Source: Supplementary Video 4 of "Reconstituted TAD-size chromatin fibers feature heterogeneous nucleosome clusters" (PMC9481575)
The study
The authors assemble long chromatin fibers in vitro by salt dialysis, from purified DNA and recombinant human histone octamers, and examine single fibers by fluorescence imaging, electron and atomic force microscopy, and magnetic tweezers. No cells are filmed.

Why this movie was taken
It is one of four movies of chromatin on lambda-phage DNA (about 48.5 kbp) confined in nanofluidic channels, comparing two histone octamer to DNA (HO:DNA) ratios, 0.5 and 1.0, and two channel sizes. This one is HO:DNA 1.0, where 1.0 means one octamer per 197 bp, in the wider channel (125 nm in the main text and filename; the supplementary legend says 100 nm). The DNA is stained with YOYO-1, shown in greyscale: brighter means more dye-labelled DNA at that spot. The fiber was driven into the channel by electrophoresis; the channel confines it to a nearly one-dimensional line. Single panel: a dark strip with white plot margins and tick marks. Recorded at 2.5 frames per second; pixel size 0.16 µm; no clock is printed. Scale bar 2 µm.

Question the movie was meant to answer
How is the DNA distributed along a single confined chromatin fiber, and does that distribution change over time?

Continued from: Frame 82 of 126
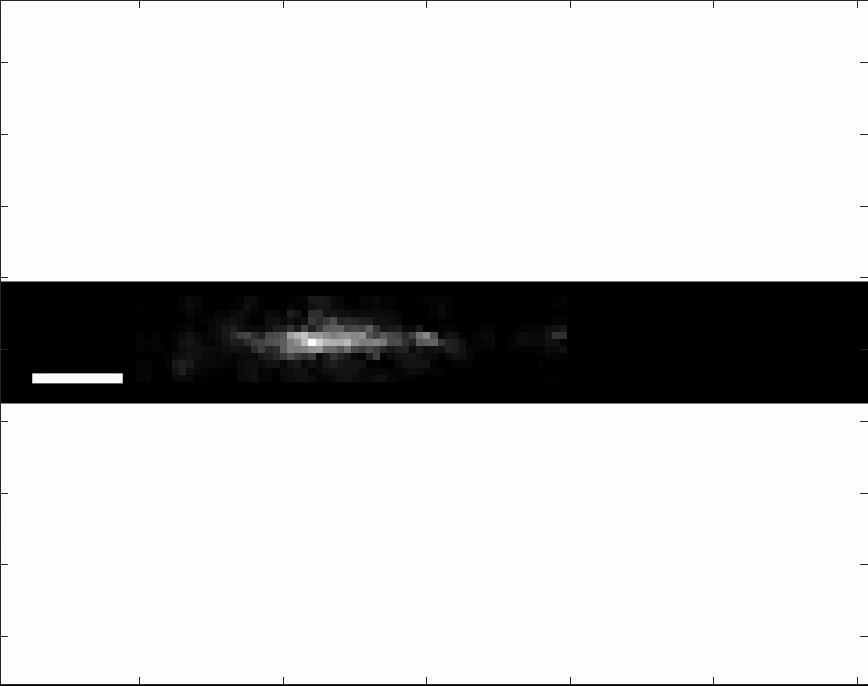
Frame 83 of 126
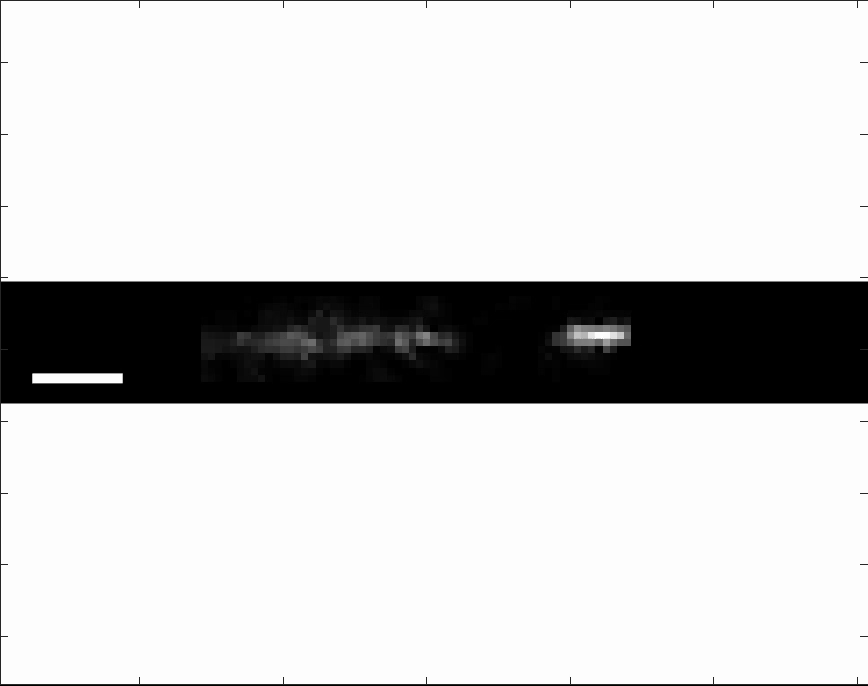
The fiber flattens the DNA along its long arm within 0.4 s while keeping the arm spread out. The arm still covers about 5.5 µm, but its strong peak 2.8 µm from the site is gone: weak patches roughly 1.4 µm apart are now nearly equal, and the site is about as bright as any of them. That evening-out compares regions that stay in view, so it probably reflects loosening of a fold in the arm. It also weakens the idea of a lasting second contact at the former peak.

The brightest feature is now a far cluster about 1.4 µm long in view, centred some 3.8 µm from the site. It probably did not condense in this interval. The displayed stretch shifted about 1.4 µm toward it, and a frame earlier almost all of its position lay outside the display. The cluster may have been there unseen since it was last visible, and much of the arm's dimming is then rescaling to this brighter object. A tethered far arm that stays folded, or a separate fragment nearby, both fit; no DNA need have crossed the site. The cluster's straight outer edge is the display limit, so its true length is unknown.

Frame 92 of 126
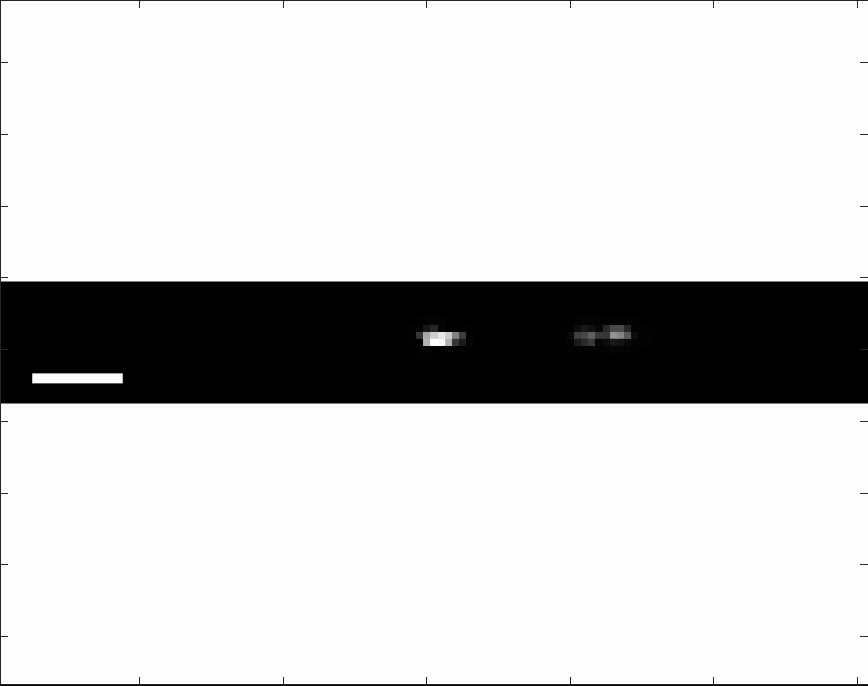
The fiber condenses DNA at the persistent site while a dense far cluster stays in place, so the two states are not mutually exclusive. For about 1.6 s the far cluster dominates and the long arm is dispersed and faint. An arm patch about 3 µm from the site then rivals it. Within the next 0.8–1.2 s the arm shrinks to a faint spot and then from view, and the site sharpens. By the last frame the site is brightest and the far cluster has split into two weaker spots about 0.7 µm apart.

The arm's DNA may have folded into the site, but rescaling to bright, compact spots could also hide it. The reversal between site and far cluster is more secure, because both are then in view and uniform rescaling cannot reverse their order. The far cluster's peak wanders less than 1 µm over 3.6 s, although the display limit cuts its outer part in some frames. This suggests a tethered arm or another weak hold; a slow fragment remains possible. The arm's return near 2.8 µm modestly revives a preferred fold or contact there.

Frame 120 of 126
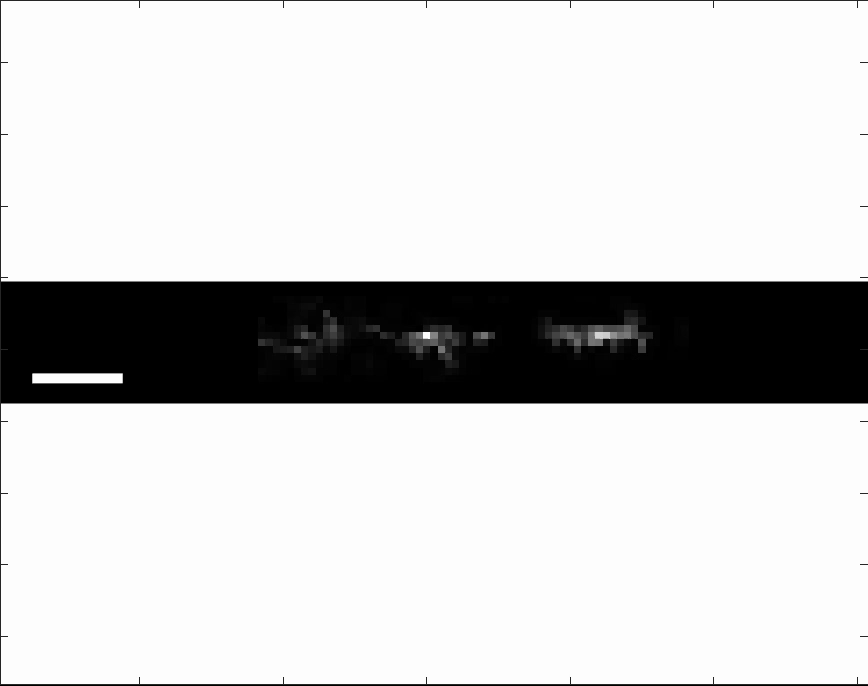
The fiber passes through several arrangements in these 11.2 s while its site stays within about 0.2 µm. The far cluster first regains the lead for more than 2 s, about 4 µm from the site, with a dispersed arm also visible. The arm then gathers 2–3 µm from the site, rivals it, and stretches to about 6.5 µm. For about 2.4 s the site is nearly the only dense DNA, after which the arm reappears and now the far side does too. The site's DNA is currently a looser patch about 1.5 µm long, and the far DNA is a stretch about 2.3 µm long peaking near 3.8 µm.

While the site stood alone, both flanks lay within the displayed stretch, so their DNA really was dilute beside it; their return argues against lasting compaction. Thermal opening of loose folds and weak nucleosome contacts probably explains the spreading. The arm's apparent reach of 3.7 µm is only the display limit, so the 8.5 µm span is a minimum. A small spot 1.3 µm beyond the site narrows the gap to about 1 µm. With the far region's recurring position, this modestly favours one tethered fiber over a separate fragment, though dye-induced breakage is not excluded. The grainy texture suggests amplified weak signal, so the finest patches may not be real domains.

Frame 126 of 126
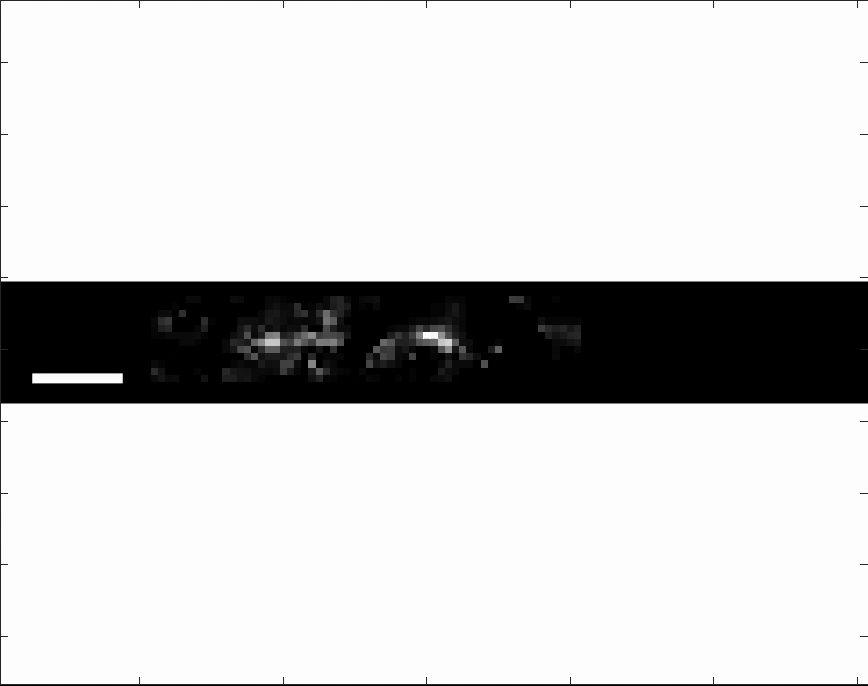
The fiber ends the movie with its DNA still uneven and its site still in the same place. Over the first 1.6 s the site briefly leads, then the far cluster takes over and holds its peak within about 0.2 µm from one frame to the next. The site dims to about a fifth of it while both are in view, so this change of order is real. The outer arm, however, has been left outside the displayed stretch, which followed the far cluster; only its inner 2–3 µm can be said to be faint.

In the next 0.4 s the site and a broad arm patch 2–4.5 µm away become the brightest signals. The far cluster seems to shrink to specks, but the displayed stretch has swung back about 4 µm and now ends before most of its position. Its loss therefore does not show recoil, release of a hold, or transfer across the site. The last two frames are grainy, with isolated specks, so their fine structure is probably amplified noise.

The fiber shows recurring preferred positions and no steady trend. A dense site that fades and returns in place fits a weak wall contact, a constriction or stable stacking, with thermally moving flanks. Whether nucleosome contacts or the channel wall set those positions cannot be told from this movie alone.

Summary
The fiber is lambda DNA wound onto histone octamers and confined so that its order along the channel stays readable. With no motor or remodeller present, thermal motion probably drives its rearrangements, folding and stretching DNA linked by weak, reversible nucleosome contacts. At 0 s its visible main part spans about 5 µm, with dense clusters joined by dim stretches. The dense cluster of that first frame marks a site that recurs within about 0.5 µm throughout, although it dims at times, as at 2.4 s and near 25 s. On one side a patchy arm spreads to about 8 µm and gathers again; on the other a far cluster recurs about 4 µm away. The site also stands nearly alone for 1–2.5 s at a time, near 9, 19 and 45 s, before flanking DNA returns. The fiber ends uneven, without lasting compaction. A wall contact, a constriction or stable stacking could hold the site. The display covers only about 9.6 µm and follows the signal, so much of the apparent switching between far cluster and arm cannot be taken as DNA changing sides.

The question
Partly answered. DNA is distributed unevenly along this fiber, in dense clusters separated by dim stretches, as frames 1 and 71 show best. The distribution changes repeatedly within 0.4 to about 1 s: it is spread along the arm in frame 62, concentrated at the site in frame 71 and mostly along the arm in frame 82. Frame 126 is again uneven, so there is fluctuation without a clear trend. Changes between site and arm, and standing-alone phases with both flanks in view, are the secure part. Sudden gains and losses of the far cluster, as at 32.8 s and near 50 s, coincide with shifts of the displayed stretch and are not. The movie cannot show whether clusters are nucleosome-rich, because histones are unlabelled and intercalators bind wrapped DNA poorly in cell nuclei (PMC6867626). Rescaling of each frame, clipping of weak signal and compression limit measurement of DNA amounts, and one fiber cannot establish the effect of octamer ratio or channel width.

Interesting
1. The fiber repeatedly becomes dense at one place for 50 s. This could mark a compact domain or a sticking point on the wall. I am confident of the recurrence, not the cause. The companion fiber at ratio 1.0 in the narrower channel also keeps a long-lasting fixed bright position, whereas the one at 0.5 in the wider channel wanders; with one fiber each, this is only a hint. Labelled histones would test nucleosome enrichment; moving the fiber along the channel would show whether the site travels with it.

2. The visible DNA often fills the whole 9.6 µm that is displayed, whereas my rough estimate for a saturated, unfolded nucleosome array is 6–7 µm. The arm alone can reach about 8 µm from the site while other signal lies 4–7 µm beyond it at other times. Nucleosome-poor DNA, partial unwrapping or YOYO-1 lengthening could explain this; a separate fragment or noise could inflate it. Confidence is low. Uncropped images, nucleosome counting by electron microscopy and a dye titration would test it.

3. The far cluster keeps returning near the same distance from the site. It could be a folded second arm, held weakly, or a separate fragment. Its recurrence is fairly secure; whether it exchanges DNA with the arm is not. Uncropped, faster imaging at fixed contrast, with one DNA end labelled, and bare-DNA controls would distinguish these.

